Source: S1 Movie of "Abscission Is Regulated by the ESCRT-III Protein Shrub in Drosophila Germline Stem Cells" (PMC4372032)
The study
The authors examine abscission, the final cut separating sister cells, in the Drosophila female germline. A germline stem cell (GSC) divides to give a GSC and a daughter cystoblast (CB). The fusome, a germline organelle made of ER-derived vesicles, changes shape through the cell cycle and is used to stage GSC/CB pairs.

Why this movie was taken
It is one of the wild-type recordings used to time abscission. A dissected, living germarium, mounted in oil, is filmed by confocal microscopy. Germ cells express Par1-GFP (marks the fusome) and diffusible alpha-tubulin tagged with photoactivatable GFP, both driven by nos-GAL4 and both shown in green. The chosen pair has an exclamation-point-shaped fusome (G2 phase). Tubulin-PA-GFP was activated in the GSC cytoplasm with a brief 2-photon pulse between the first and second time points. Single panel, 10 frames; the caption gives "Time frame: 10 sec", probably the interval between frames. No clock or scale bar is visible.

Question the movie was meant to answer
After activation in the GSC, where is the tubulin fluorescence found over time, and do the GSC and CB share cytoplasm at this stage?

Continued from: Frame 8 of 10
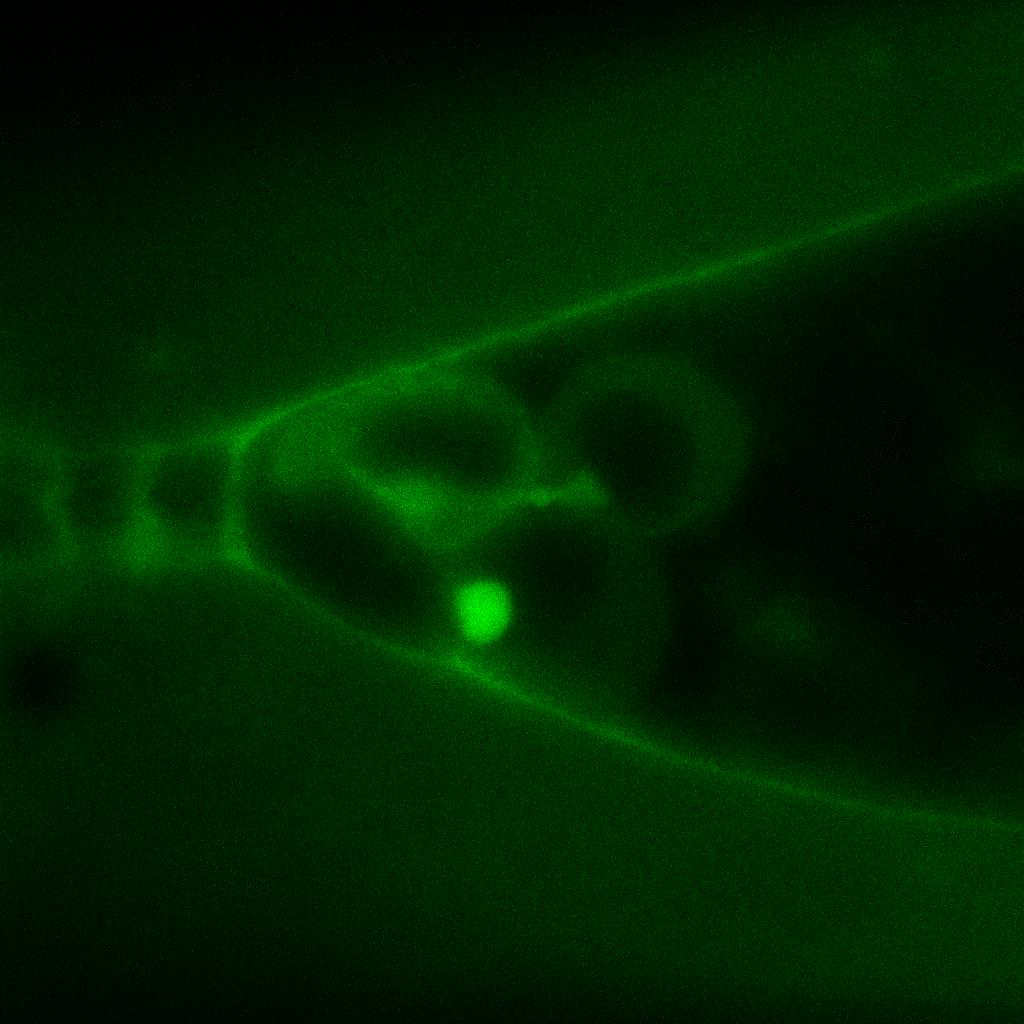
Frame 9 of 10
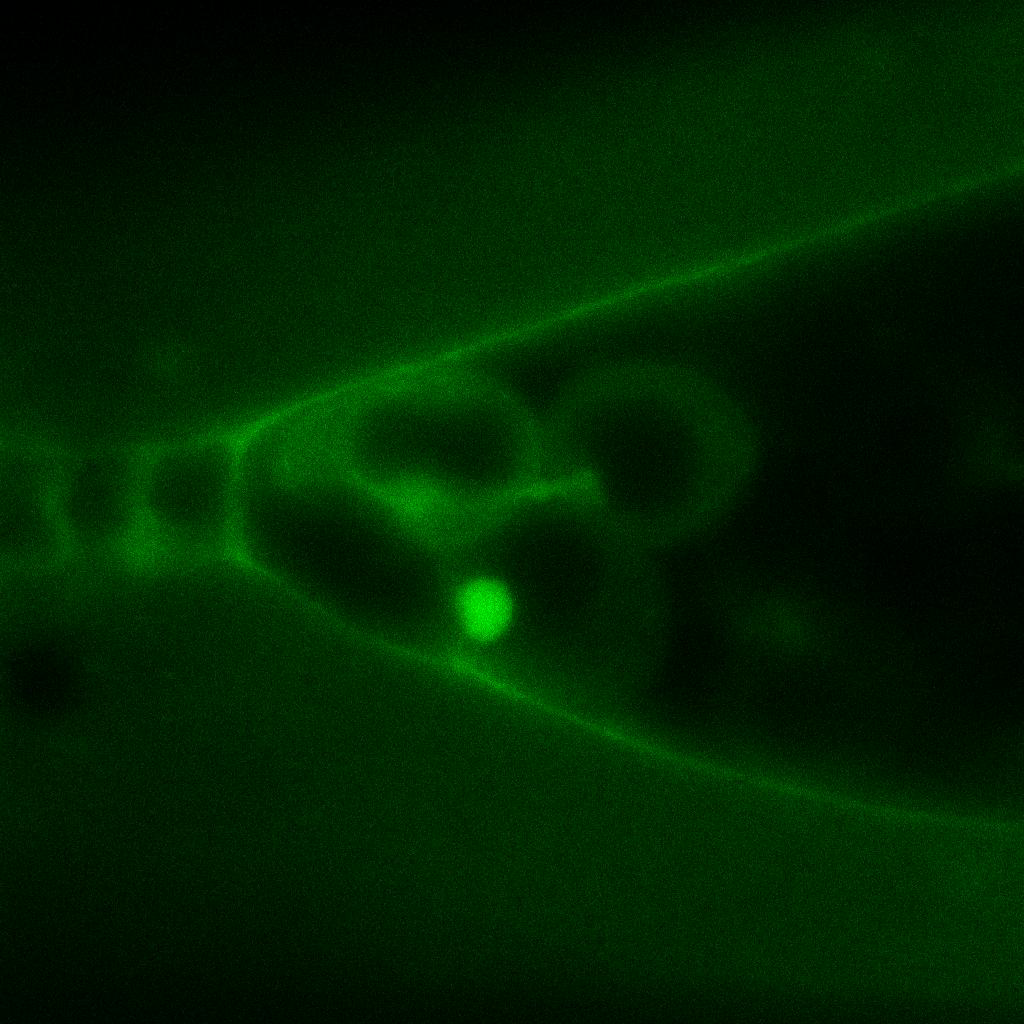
The sisters changed little over this interval: the CB keeps its activated tubulin, with its ring about as bright as before around a still-dark nucleus, and the GSC stays brighter, with little or no dimming. The levelling therefore continues. A CB that holds its signal under repeated imaging still fits a small inflow through an open bridge, but a bridge that had closed, with little bleaching, could look the same. The main evidence for shared cytoplasm remains the CB's earlier rise, while the germ cell with the bright round fusome stayed nearly constant.

The fusome still runs unbroken from the GSC to beside the CB nucleus. Its swelling and wedge now blend into a smoother bar, as the swelling did once before and then reversed, so a small change of focus is likelier than remodelling. Nothing here shows abscission.

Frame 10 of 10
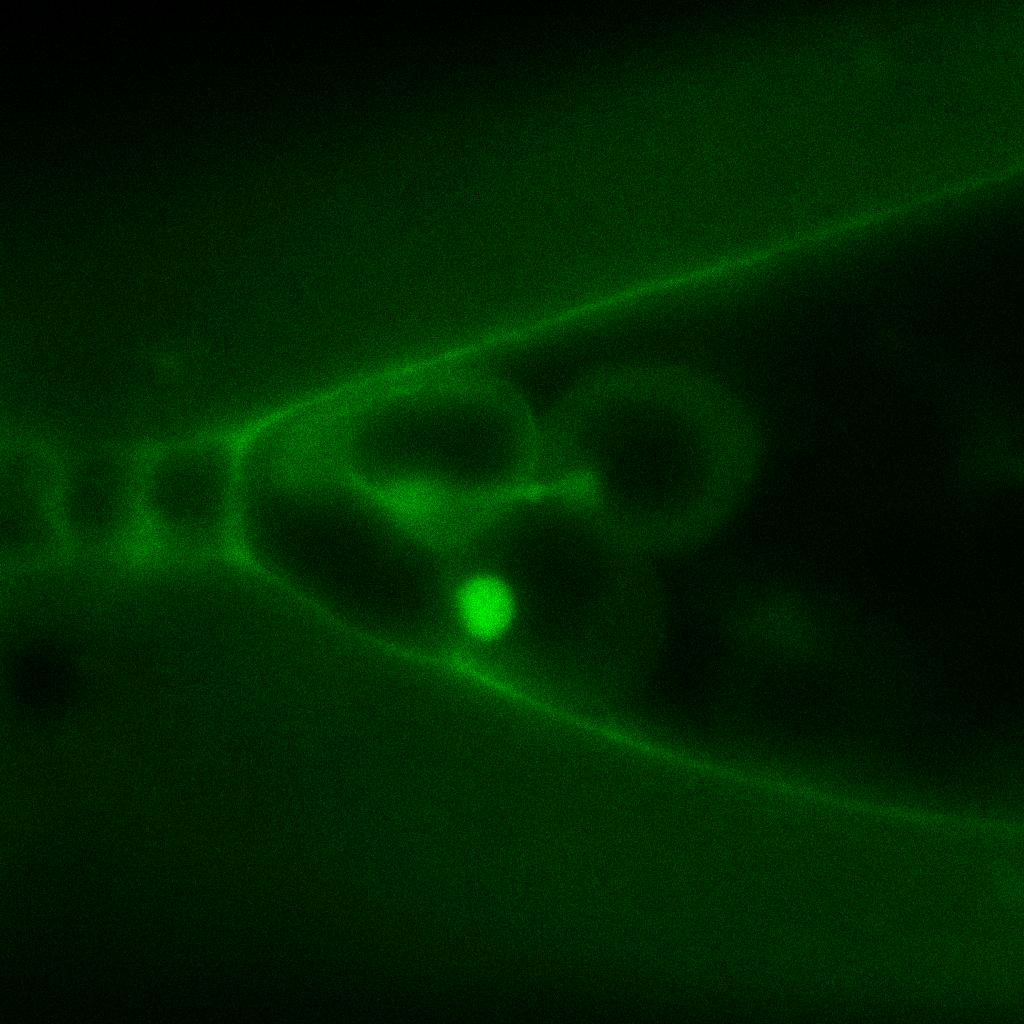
The sisters end the recording much as they were one interval earlier: the CB keeps its ring of activated tubulin around a dark nucleus, and the GSC stays brighter, with little change in either. Over the series, tubulin activated in the GSC appeared in the CB over about five intervals after the pulse and stayed there, while the germ cell with the bright round fusome kept a nearly constant level. The CB's outline is now almost as wide as before the pulse, yet its cytoplasm is far brighter, so a different focal plane is a poor explanation for the gain. The simplest reading is that this G2 pair still shared cytoplasm and abscission had not happened when the pulse was given. The levels never equalised, probably because the fusome-filled bridge restricts flow, though microtubule-bound tubulin could contribute. The late plateau alone cannot show that the bridge stayed open to the end.

The swelling and the CB's wedge are distinct again, joined by a narrow stretch. This supports focus as the cause of their earlier blending, and the fusome shows no visible break.

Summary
A female GSC and its daughter CB stay joined through a narrow bridge containing fusome until abscission separates them in G2. If the interval is 10 s, the movie spans about 90 s. At 0 s (frame 1), Par1-GFP marks an exclamation-point fusome and the germ-cell cytoplasm is nearly dark. By about 10 s (frame 2), tubulin lights the whole GSC cytoplasm and much less its nucleus, fitting fast diffusion of soluble tubulin mostly held out by an intact envelope. The CB and an unconnected germ cell rise slightly and equally, so this first step is probably stray light or activation. Between about 20 and 60 s (frames 3–7), the CB's cytoplasm brightens into a ring, most sharply at frame 4, while the GSC dims and the unconnected germ cell barely changes. This is probably tubulin passing slowly through the bridge. From about 70 to 90 s (frames 8–10), the CB levels off and the GSC stays brighter. The fusome shows no lasting break. The CB piece fades and returns, probably through focus shifts.

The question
Tubulin activated in the GSC first fills that cell, then accumulates in the CB, so the pair very probably still shares cytoplasm in this G2 stage. Frame 1 shows the dark baseline, frame 2 the GSC-restricted signal, frames 3–7 the CB's rise, and frames 8–10 its persistence. After the pulse the CB's signal rises by almost half, while the germ cell with the bright round fusome changes by only a few per cent, which argues against a general rise in background. In frame 10 the CB's outline is nearly as wide as in frame 1, so focus explains little of the total gain, though it may distort single steps. In the paper's companion recording of a late-G2 pair, a similar activation of the GSC leaves the CB flat, so neither a bright neighbour nor imaging alone produces such a rise. Levels never equalise, and the plateau cannot show whether the bridge stayed open to the end. The movie does not show abscission.

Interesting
1. Tubulin fills the GSC within one interval but enters the CB slowly, and the rise levels off while the GSC is still about twice as bright. In the companion stem cyst of a shrub heterozygote, the cell next to the GSC keeps gaining to the last frame. Here the fusome-filled bridge may restrict flow, microtubules may retain tubulin, or the bridge may tighten during filming. The levelling is fairly certain, its cause is not. Longer recordings and inert tracers of different sizes, with and without microtubule depolymerisation, would test this.

2. The GSC's large Par1-GFP mass loses most of its contrast at the pulse, then regains roughly a quarter of the loss by about 50 s (frame 6) and little more. The GSC fusome in the late-G2 recording also fades at the pulse and partly recovers. Par1 may have a quickly exchanging pool on the fusome. I am moderately sure, as focus and surrounding tubulin interfere. Fusome FRAP with z-stacks and a separately coloured tubulin would test this.

3. The GSC's dark nucleus is rounder in frames 2–4 and more elongated in frames 8–10, the CB's outline narrows and then widens again, and the CB's fusome piece changes from round to wedge-like. The nucleus may rotate or deform while the fusome is remodelled. I have low confidence, since the CB's reversible change points to drift, which could explain all three. Three-dimensional imaging with envelope and fusome markers, without the pulse, would decide.

